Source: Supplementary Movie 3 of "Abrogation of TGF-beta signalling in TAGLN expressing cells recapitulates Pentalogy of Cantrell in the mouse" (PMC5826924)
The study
The authors delete the TGFβ receptor gene Tgfbr2 in cells that express Transgelin (Tagln), using Tagln-Cre:Tgfbr2 flx/flx mice, and examine the embryos by micro-CT, tissue staining and direct observation to ask what TGFβ signalling in these cells does in the development of the ventral body wall, diaphragm, heart and outflow tract.

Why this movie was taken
It complements the fixed-tissue and micro-CT images with a view of a freshly harvested, unfixed mutant embryo at E14.5. It is a single panel that appears to be ordinary reflected-light colour video; no stain or fluorescent reporter is mentioned, so colours should be those of the tissue itself. Nothing is labelled in the frames. The authors' description concerns the ventral body wall, the ventral organs, the heart chambers and the outflow tract, but does not point out where each lies. No wild-type embryo is shown alongside. The movie is said to play at five frames per second; the real frame interval, total duration and scale are not given, and there is no clock or scale bar.

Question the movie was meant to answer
What does the ventral side of a fresh mutant embryo look like, and what movement, if any, can be seen in its heart and outflow tract?

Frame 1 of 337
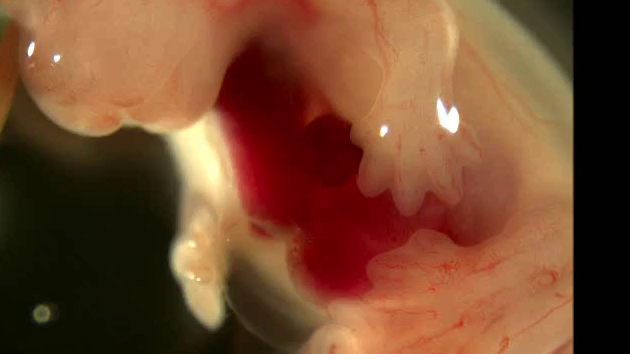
This is a freshly harvested E14.5 mouse embryo in which the muscular ventral body wall has not closed over its organs. Beneath the snout and beside the near forepaw, with its digits well separated at their tips, lies a large, blood-rich mass, and the vessel-laced flank skin ends in an irregular edge next to it. Haemoglobin provides the natural contrast. Lying between the forelimbs and directly below the snout, the mass is probably heart and great vessels rather than liver, which normally sits further tailward; the darker rounded lobe near the digits could be a blood-filled chamber, but one still frame cannot settle that. A thin, translucent curved edge between the pale far forelimb and the flank is probably part of a membrane over the organs.

Normally, muscle, connective tissue and skeletal precursors spread from the flanks toward the midline and strengthen the thin primary body wall, although gut loops still occupy a physiological umbilical hernia at this age. In other embryos of this genotype these layers stop at the sides and only a thin sac covers the midline (PMC5612253), which makes handling damage a less likely cause here. The heart is normally by now largely septated and pumps into a divided outflow tract. Tagln marks smooth muscle, the early embryonic heart and some myofibroblast-like cells, so deleting Tgfbr2 there tests whether they need TGFβ signals to build and close these structures. Whether the heart still beats awaits later frames.

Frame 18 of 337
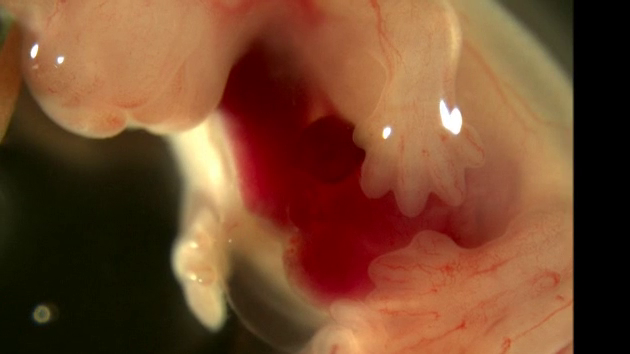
The exposed organs shift slightly against the body wall, but no heartbeat can be recognised yet. A small blood-rich sliver, lying beside the pale tissue near the far forelimb, is present at first, disappears within a few frames and does not return in this interval. Meanwhile, the lower lobe pushes its margin slightly toward that side, while the snout and near forepaw drift together, as expected if the whole embryo is moving.

The sliver could be the edge of an organ slipping behind tissue, or blood draining from a small space. Either could follow from a contraction nearby, but passive settling of soft organs without a firm wall around them is just as plausible. A chamber filling and emptying should change repeatedly; this change happens once. The dark rounded lobe near the digits keeps nearly the same outline and depth of colour, so it shows no clear emptying, and its identity as a heart chamber remains unproven.

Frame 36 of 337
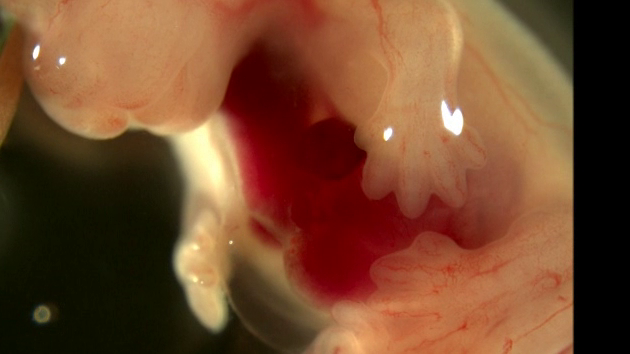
The blood-rich sliver beside the far forelimb refills, so a cyclic, probably cardiac, movement is now more likely. It is absent at first, shows as a faint blush in the pale tissue by frame 24, is distinct by frame 30, and is deeper and sharper-edged by frame 33, then changes little. This corrects my earlier note, which treated its loss as a single event: one-way settling or draining does not explain a return, and the embryo's slight drift is too small to uncover it.

A thin-walled chamber such as an atrial appendage would pale as it empties and redden as blood collects, so the gradual return probably reflects relaxation and filling. Alternatively, a beating heart nearby may push a blood-rich edge in and out of view. One return does not establish a rhythm, and no rate can be given without real timing. The dark rounded lobe near the digits narrows gradually by nearly a tenth while staying just as dark, so it may also be part of a moving heart, though it shows no emptying.

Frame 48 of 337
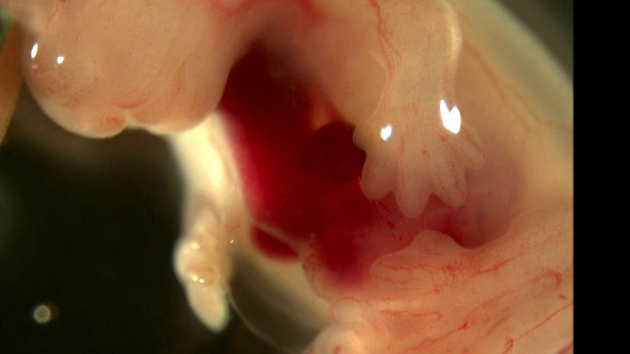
The lower lobe of the exposed mass now appears to contract and lose blood, the strongest sign so far that it belongs to the beating heart. Little changes up to about frame 40. Then its rounded margin draws inward and its lower part pales, most clearly by frame 48, while fine vessels beside the near digits stand out against the paler tissue. The snout and limbs barely move, so drift of the whole embryo cannot explain this.

At the same moment, the tissue just headward of the lobe, between it and the large mass below the snout, deepens in colour. Blood leaving a ventricle would enter the outflow tract, which lies on that side, so this could be ejected blood; a shift of darker tissue into the same place is the main alternative.

The blood-rich sliver beside the far forelimb broadens and deepens as the lobe shrinks. This opposite timing would fit a ventricle emptying while an atrium fills, and it refines my last note: the sliver's filling need not mean that the whole heart is relaxing. However, the retreating lobe may partly uncover the sliver. The dark rounded lobe keeps much the same size and depth of colour, so it is not visibly emptying.

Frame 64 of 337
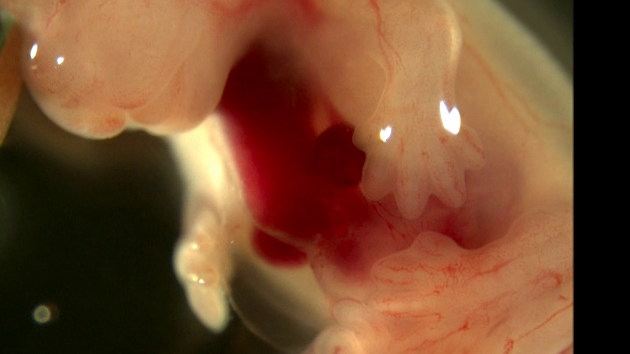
The lower lobe keeps losing blood-filled area, continuing the change that began just after frame 40, with no refilling. Its deep-coloured area has already halved by about frame 55; after that the core shrinks only slowly toward the dark rounded lobe through frame 64, while the tissue beside the near digits pales and the fine vessels there stand out more clearly. The sliver beside the far forelimb grows fuller and extends lower over the same period, while the snout and limbs hold almost still.

The pool just headward of the lobe deepens further and then holds its colour as the lobe stops shrinking. That suits a ventricle pushing blood into its outflow tract and then staying contracted, while an atrium fills. My last note leaned firmly toward a beating heart: rolling of the organs, or passive drainage, could also produce this change. Relaxation and refilling of the lobe, with the headward pool paling again, would be the deciding test. No rate can be given, because the real frame interval is unknown.

The dark rounded lobe shifts slightly toward the digits but stays dark, so it is probably being tugged rather than emptying.

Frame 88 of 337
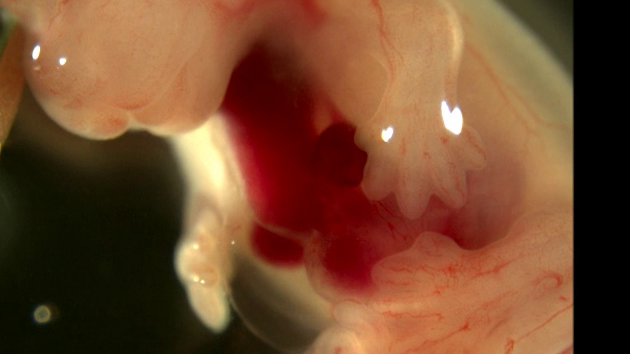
The lower lobe relaxes and refills with blood, which is the test the last note was waiting for, so it is now very probably a beating heart chamber, most likely ventricular. It stays pale and drawn in through about frame 76, begins to darken by frame 80, then fills: by frame 88 a deep, rounded pool of blood occupies its centre behind a still pale rim, which bulges slightly toward the far forelimb. The snout and limbs barely move, and one-way drainage, which I had kept open, cannot account for this return.

The pool headward of the lobe begins to pale as the lobe refills. Its opposite timing is what an outflow tract would show as it drains after ejection, though displaced tissue could still contribute. The sliver beside the far forelimb remains full, with no measurable narrowing yet, so early ventricular filling may draw on atrial blood that is replaced from the veins as it leaves. By frame 88 the lobe has regained less than half of the blood-filled area it lost, so refilling is slower than emptying was.

The dark rounded lobe near the digits shows no change in size or colour.

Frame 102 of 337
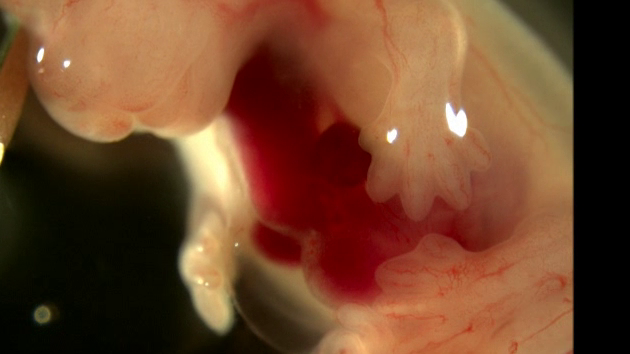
The lower lobe keeps filling and stretching, which fits a ventricle late in relaxation. Its blood pool, still set back behind a broad pale rim at frame 88, spreads toward the rim and downward, fastest up to about frame 93 and more slowly through frame 102. The rim thins and bulges toward the far forelimb, while the tissue beside the near digits reddens again and hides its fine vessels. Fast filling that then slows is usual for a relaxing chamber as its wall tightens, though pressure is not measured here.

The sliver beside the far forelimb becomes shallower, its lower edge drawing up. This strengthens the case for an atrium emptying as the ventricle fills, but the bulging lobe still covers part of it.

The snout and both forelimbs shift together slightly around frame 93, so the whole embryo has drifted; the lobe's rim advances against that drift. The dark rounded lobe moves with the body and shows no clear emptying.

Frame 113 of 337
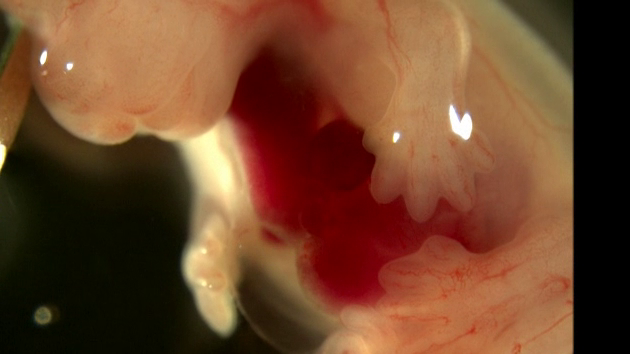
The presumed atrium now contracts and empties, topping up a ventricle that has already filled, which is the order of a normal heartbeat. The blood-rich sliver beside the far forelimb narrows slowly through about frame 107. It then shrinks quickly, drawing up from below and away from the lower lobe, until only a thin slit remains at frame 113. Pale tissue now separates the slit from the lobe, so the lobe's edge is not simply covering it; the atrial wall has probably pulled in, although it could also have turned out of view.

Meanwhile the lower lobe deepens in colour and bulges a little further toward the far forelimb, against a slight drift of the snout and forepaws. The sliver vanished similarly near the start, so this second loss makes a repeating, very probably cardiac, cycle more convincing. Slow refilling and abrupt emptying suit active atrial contraction.

The dark rounded lobe widens by about a tenth just as the sliver collapses, without any change in colour. It therefore moves with the cycle. It may be a thin-walled chamber distended by displaced blood, or a rounded structure turning to show a broader face.

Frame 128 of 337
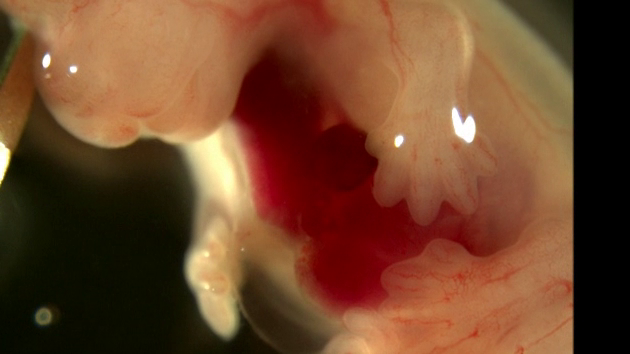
The presumed atrium finishes emptying and stays empty, while the ventricle holds its full load and has not yet begun to contract. The slit of blood still beside the far forelimb at frame 115 is gone by frame 118, leaving only pale tissue, and does not return by frame 128. The lower lobe bulges slightly further toward that limb, its blood reaching closer to the rim, then changes little, as expected when the atrium's last blood enters a nearly stretched ventricle. The slight shared drift of snout and limbs does not explain the sliver's loss.

The pause fits the atrioventricular delay, when slow conduction between the chambers holds back ventricular contraction, although no electrical activity is recorded. Near the start, the sliver also vanished and refilled before the lobe contracted around frame 40. If this is a regular beat, the sliver should return soon and the lobe should then shrink. The dark rounded lobe keeps its widened outline and its deep colour.

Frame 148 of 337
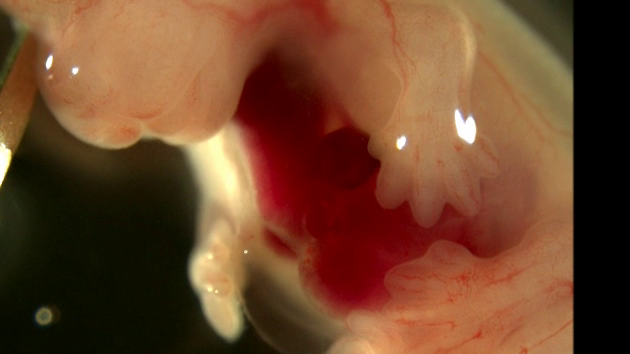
The presumed atrium relaxes and refills while the ventricle still holds its load, the first half of what the last note predicted. The sliver beside the far forelimb is missing through about frame 135, returns as a faint blush by frame 138 and becomes a deep, sharp-edged pool by frame 148. The same blush appeared around frame 24, so the cycle probably repeats about every 114 frames, though without real timing this gives no heart rate.

The lower lobe keeps nearly the same outline and colour apart from a slight drift shared with snout and limbs. Blood entering the atrium therefore probably comes from the veins, although a small backflow from the ventricle cannot be excluded. An atrium that refills before the ventricle contracts implies a long atrioventricular delay, perhaps because cooling or failing tissue conducts slowly. If the pattern holds, the lobe should begin shrinking within about ten frames.

The dark rounded lobe narrows back by about a tenth as the sliver refills, reversing its earlier widening without paling, as it also did near the start. The two therefore change in opposite directions, which argues against the lobe being an atrial appendage emptying in step with the sliver.

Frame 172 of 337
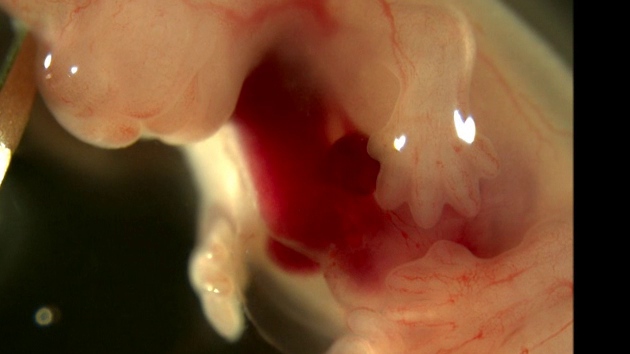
The ventricle contracts on schedule, so the sequence of atrial emptying, atrial refilling and ventricular contraction has now repeated, making a coordinated heartbeat very likely. The lower lobe is still full at frame 152, is visibly paler by frame 156, and shrinks most up to about frame 160. Its rim then pulls in more slowly; by frame 172 its deep-coloured area is less than half of what it was. The previous contraction began just after frame 40, which gives a cycle of about 110 frames.

The pool headward of the lobe deepens as the lobe pales, exactly as in the first contraction, while the mass nearer the snout keeps its colour. A repeated, local deepening makes blood ejected into a broad outflow tract the likeliest reading, although no moving blood is resolved. With the ventricle contracted, two residual pools remain, one in the lobe and a shallower one beside the near digits, with a paler band between them; these are possibly two ventricular cavities.

The presumed atrium swells and extends toward the retreating ventricle, through venous inflow, valve leakage or simple uncovering. Fine vessels reappear beside the near digits, possibly coronary vessels on the heart surface. The dark rounded lobe shifts toward the digits without paling, so it is probably being pulled.

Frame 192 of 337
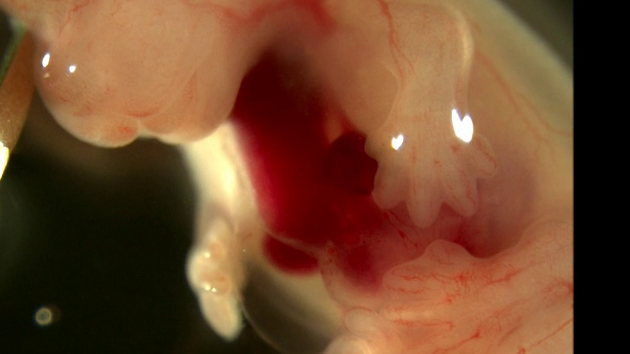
The ventricle stays contracted and largely emptied for most of this interval, then probably begins to relax at the very end. The lower lobe keeps its drawn-in rim and pale tissue with only a small residual pool through about frame 185. By frames 189–192 that pool looks slightly deeper and broader, though the change is still small. The previous refill began around frame 80, so a start near frame 190 fits a cycle of about 110 frames.

The pool headward of the lobe stays deep throughout this plateau, as an outflow tract would if it held ejected blood until the ventricle relaxed. The presumed atrium stays full and sharp-edged, with little change in size, as expected while it holds blood before the ventricle accepts it. The long plateau suggests that the muscle shortens and relaxes slowly, probably because the tissue is cool or short of oxygen; a mutant-specific defect cannot be judged without a control.

The snout, both forepaws and the dark rounded lobe make only small shared shifts. If relaxation has begun, the ventricle should fill within the next frames.

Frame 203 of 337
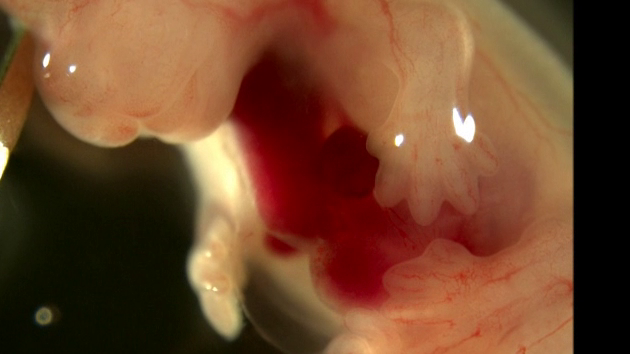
The ventricle relaxes and fills as predicted, and the presumed atrium then contracts while that filling is still under way. The lower lobe's small pool deepens steadily from frame 192, spreads toward its rim and bulges toward the far forelimb, with snout and limbs almost still, and the pool headward of it starts to pale. The sliver narrows gradually through about frame 201, probably from passive emptying and partial covering by the lobe. By frame 203 it has shrunk abruptly, leaving pale tissue between its remnant and the lobe, so covering alone cannot explain the loss.

The previous atrial emptying began after about frame 107, some 27 frames into refilling; this one comes only 11–13 frames in. My cycle of about 110 frames therefore does not hold for this atrial beat, which arrives after roughly 95. Atrial pacing is probably irregular, perhaps from unstable pacemaker activity in a cooling, isolated heart, though a mutant effect cannot be excluded.

The dark rounded lobe again widens by about a tenth as the sliver collapses, and its outline becomes clearer, without paling. The earlier widening had the same timing, so the lobe takes part in the beat.

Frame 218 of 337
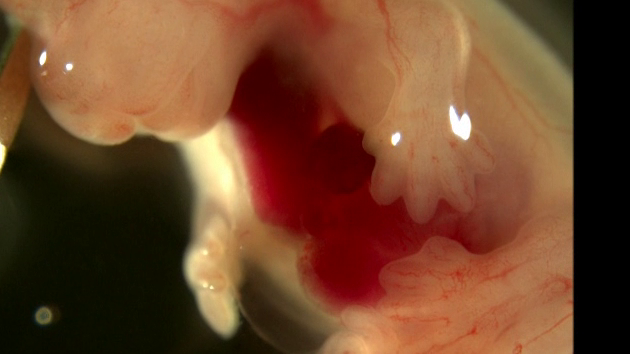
The presumed atrium completes its emptying while the ventricle takes on the last of its blood. The sliver beside the far forelimb, already cut down to a shorter pool at frame 203, collapses to a thin slit by frame 208 and is gone by frame 213, leaving only pale tissue through frame 218. Measured by complete disappearance, this atrial beat follows the previous one by about 95 frames.

The lower lobe fills further, with deep-coloured blood reaching closer to its rim and the rim bulging toward the far forelimb, partly exaggerated by a drift shared with snout and limbs. The pool headward of it continues to pale, as it did after the previous contraction. Small blood-rich specks along the lobe's upper rim are probably blood in trabecular recesses or in developing surface vessels.

The ventricle has not begun to contract. If the earlier delay holds, the atrium should refill near frame 233 and the ventricle shrink near frame 250. The dark rounded lobe keeps its widened outline and deep colour.

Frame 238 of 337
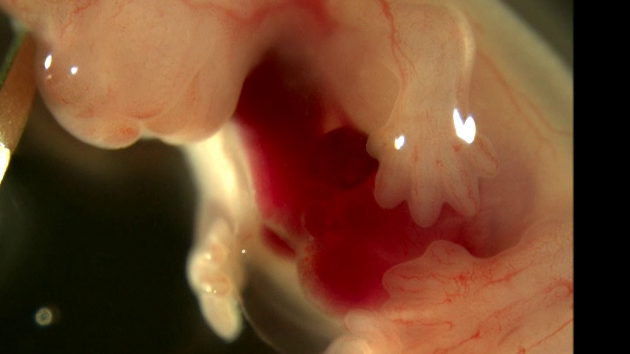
The presumed atrium relaxes and refills while the ventricle still holds its blood, so this early atrial beat keeps the usual order of events. The sliver beside the far forelimb is absent through frame 225, returns as a faint blush by frame 228, is a distinct dark slit by frame 235 and a broader, sharp-edged pool by frame 238. Blood probably enters from the veins, since the lower lobe shows no loss of outline or colour, though a small backflow cannot be excluded.

The blush comes about 90 frames after the last one, against about 114 before, so the shortened cycle carries through atrial relaxation. It also arrives a few frames earlier than I predicted.

The lower lobe bulges slightly toward the far forelimb relative to the drifting snout and forepaws, and its contraction has not begun. If conduction to the ventricle succeeds, it should shrink by about frame 250. The dark rounded lobe narrows by about a tenth as the sliver refills, as in the earlier cycles, and does not pale.

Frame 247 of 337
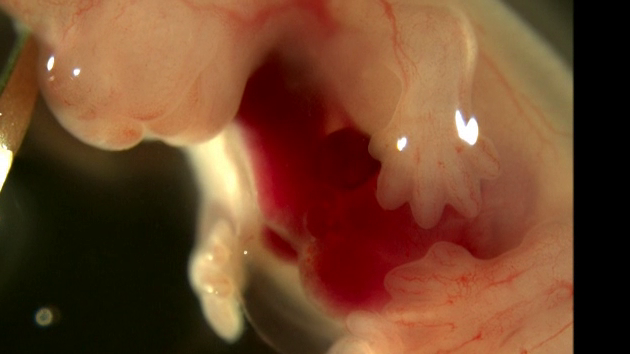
The ventricle still holds its load, and the atrium-to-ventricle delay has now used up nearly all the time it took in the two earlier beats. The lower lobe keeps its full outline and deep colour through frame 247, and its rim moves only with the small drift shared by snout and forepaws, so contraction has not clearly begun. The presumed atrium is still filling: the sliver beside the far forelimb is broader and deeper than at frame 238, and with the ventricle unchanged its blood most likely comes from the veins.

After the earlier blushes near frames 24 and 138, the lobe began to shrink about 16–18 frames later; about 19 have now passed. That difference is within the uncertainty of dating a faint blush, so it does not show conduction failing. It does make the next few frames informative: shrinkage would show that the early atrial beat reached the ventricle, while prolonged fullness would suggest slower or blocked conduction. The dark rounded lobe keeps its narrowed outline and deep colour.

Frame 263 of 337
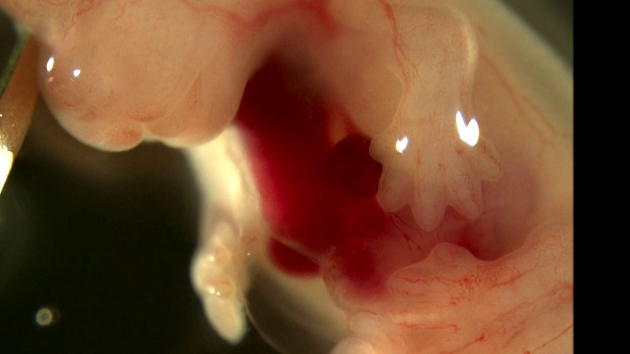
The ventricle contracts, so the early atrial beat was very probably conducted and the two chambers remain coupled one to one. The lower lobe is still full at frame 250 and perhaps starts to yield at frame 252. By frame 255 it is clearly paler beside the near digits, where fine vessels reappear, and its rim keeps drawing inward through frame 263, while snout and limbs shift only slightly.

This contraction follows the last by about 100 frames, against about 110 before, so the ventricle follows the earlier atrial beat. It comes about 40 frames after the presumed atrium emptied, compared with about 35 last time; each captured image is held for five frames, so that lag is a single image and may not be real.

The pool headward of the lobe deepens for a third time as the lobe empties, which strengthens the case for ejection into the outflow tract. The presumed atrium fills further and extends toward the retreating lobe, again through venous inflow, valve leakage or uncovering. The dark rounded lobe shifts toward the digits without paling.

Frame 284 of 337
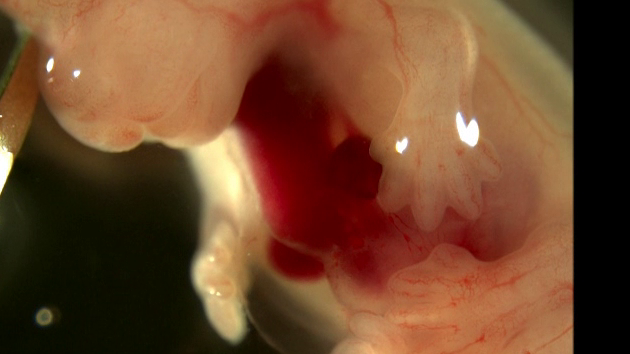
The ventricle finishes contracting and then holds, with no clear sign of relaxing yet. The lower lobe loses blood steadily through about frame 273, when its deep-coloured pool draws back from the rim and the tissue beside the near digits pales. It then changes little, keeping a small, dim residual pool through frame 284, while a second shallow pool remains beside the near digits. As after the second contraction, these are possibly two ventricular cavities. The lobe's blood-filled area has fallen by a little over half, close to the fall in both earlier contractions, so the shorter cycle has not obviously changed how the ventricle contracts. Blood behind the lobe could add to the residual colour.

The pool headward of the lobe reaches its deepest colour and stays there, again as an outflow tract would while the ventricle remains contracted. The presumed atrium goes on filling slowly toward the retreating lobe and stays sharp-edged. This fits an atrium storing venous blood until the ventricle can accept it.

Earlier refills began about 40 frames after shrinkage started, which predicts relaxation near frame 290. The dark rounded lobe stays dark and keeps its size.

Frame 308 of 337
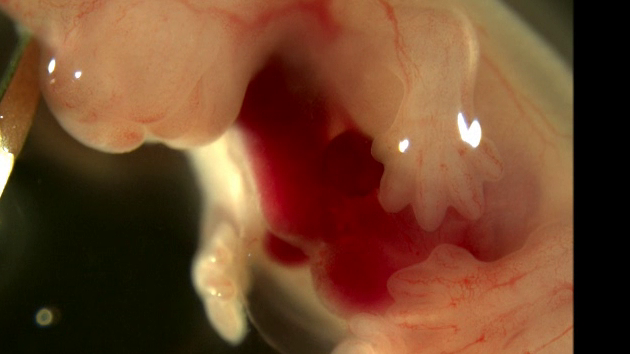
The ventricle relaxes and refills on time, and the presumed atrium passes its blood on, probably starting to contract at the very end. The lower lobe's residual pool begins to deepen by about frame 288–292, spreads fastest from frame 296 to 304, and by frame 308 fills most of the lobe, whose rim bulges toward the far forelimb. Reddening tissue again hides the fine vessels beside the near digits.

The sliver changes little until about frame 300, then narrows, and by frame 308 its lower edge has drawn up well away from its former position. The advancing lobe covers its near end but cannot explain that retreat, so the atrium is really losing volume, by passive drainage, early contraction or both.

Refilling began about 100 frames after the last, so the shorter cycle has persisted; the second atrial beat may mark a change to a faster rhythm rather than a single early beat. The dark rounded lobe shifts away from the digits as the ventricle swells, without paling.

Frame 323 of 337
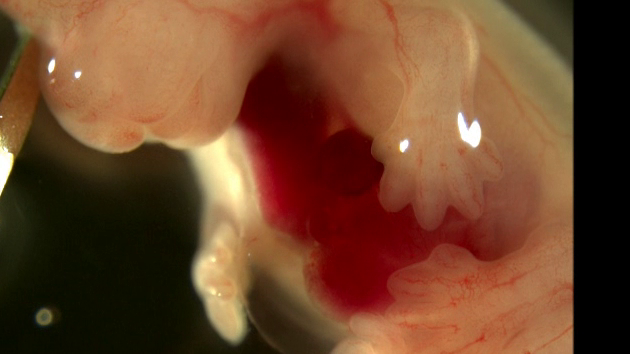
The presumed atrium contracts and empties into a ventricle that is already largely filled, again completing filling in the normal order. The sliver beside the far forelimb barely changes through frame 311, so active contraction probably began slightly later than my last note suggested. It then collapses to a narrow slit by frames 313–315, leaves only a faint trace at frames 318–321 and is gone by frame 323. Meanwhile the lower lobe's blood spreads toward its rim, and the rim bulges toward the far forelimb while snout and limbs stay almost still. The pool headward of the lobe pales further.

Complete emptying comes about 110 frames after the last, against 95 before, so the early atrial beat now looks more like a single premature beat than a lasting change to a faster rhythm. The beat-to-beat variation probably reflects an unstable pacemaker or changing conditions after harvest.

The ventricle has not begun to contract, and its next contraction would probably fall after the movie ends. The dark rounded lobe is slightly wider, as at the earlier atrial contractions, and still does not pale.

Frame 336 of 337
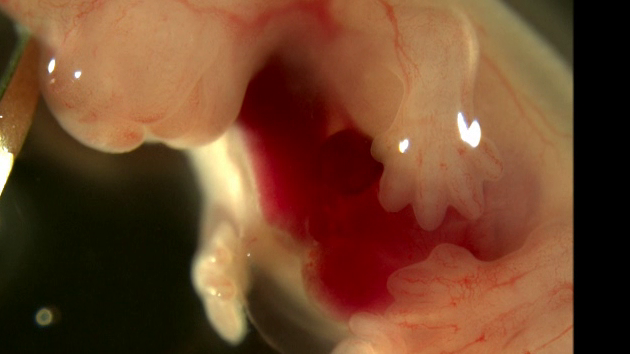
The heart ends the movie in its pause between atrial and ventricular contraction. The ventricle stays full through frame 336: the lower lobe keeps its deep colour, and its rim bulges at most slightly further toward the far forelimb while snout and limbs stay almost still. The presumed atrium remains emptied, with pale tissue where its blood pool lay and no convincing refill yet. After earlier emptyings, blood returned 15–20 frames later, so its absence at about 13 frames is expected.

Across the movie, the ventricle contracts three times, each after the atrium empties, so this mutant heart very probably keeps a coupled, slightly irregular beat. Other embryos of this genotype were likewise alive with active hearts up to E14.5 (PMC5612253). Tgfbr2 loss in Tagln-expressing cells has therefore not abolished contraction or coordination by then. Whether the beat is abnormally slow cannot be told without real timing and a control.

All three contractions were matched by a deepening pool just headward of the ventricle, which is now pale again, so blood probably does leave toward the outflow tract. The dark rounded lobe changed width with the cycle but never paled, and remains unidentified.

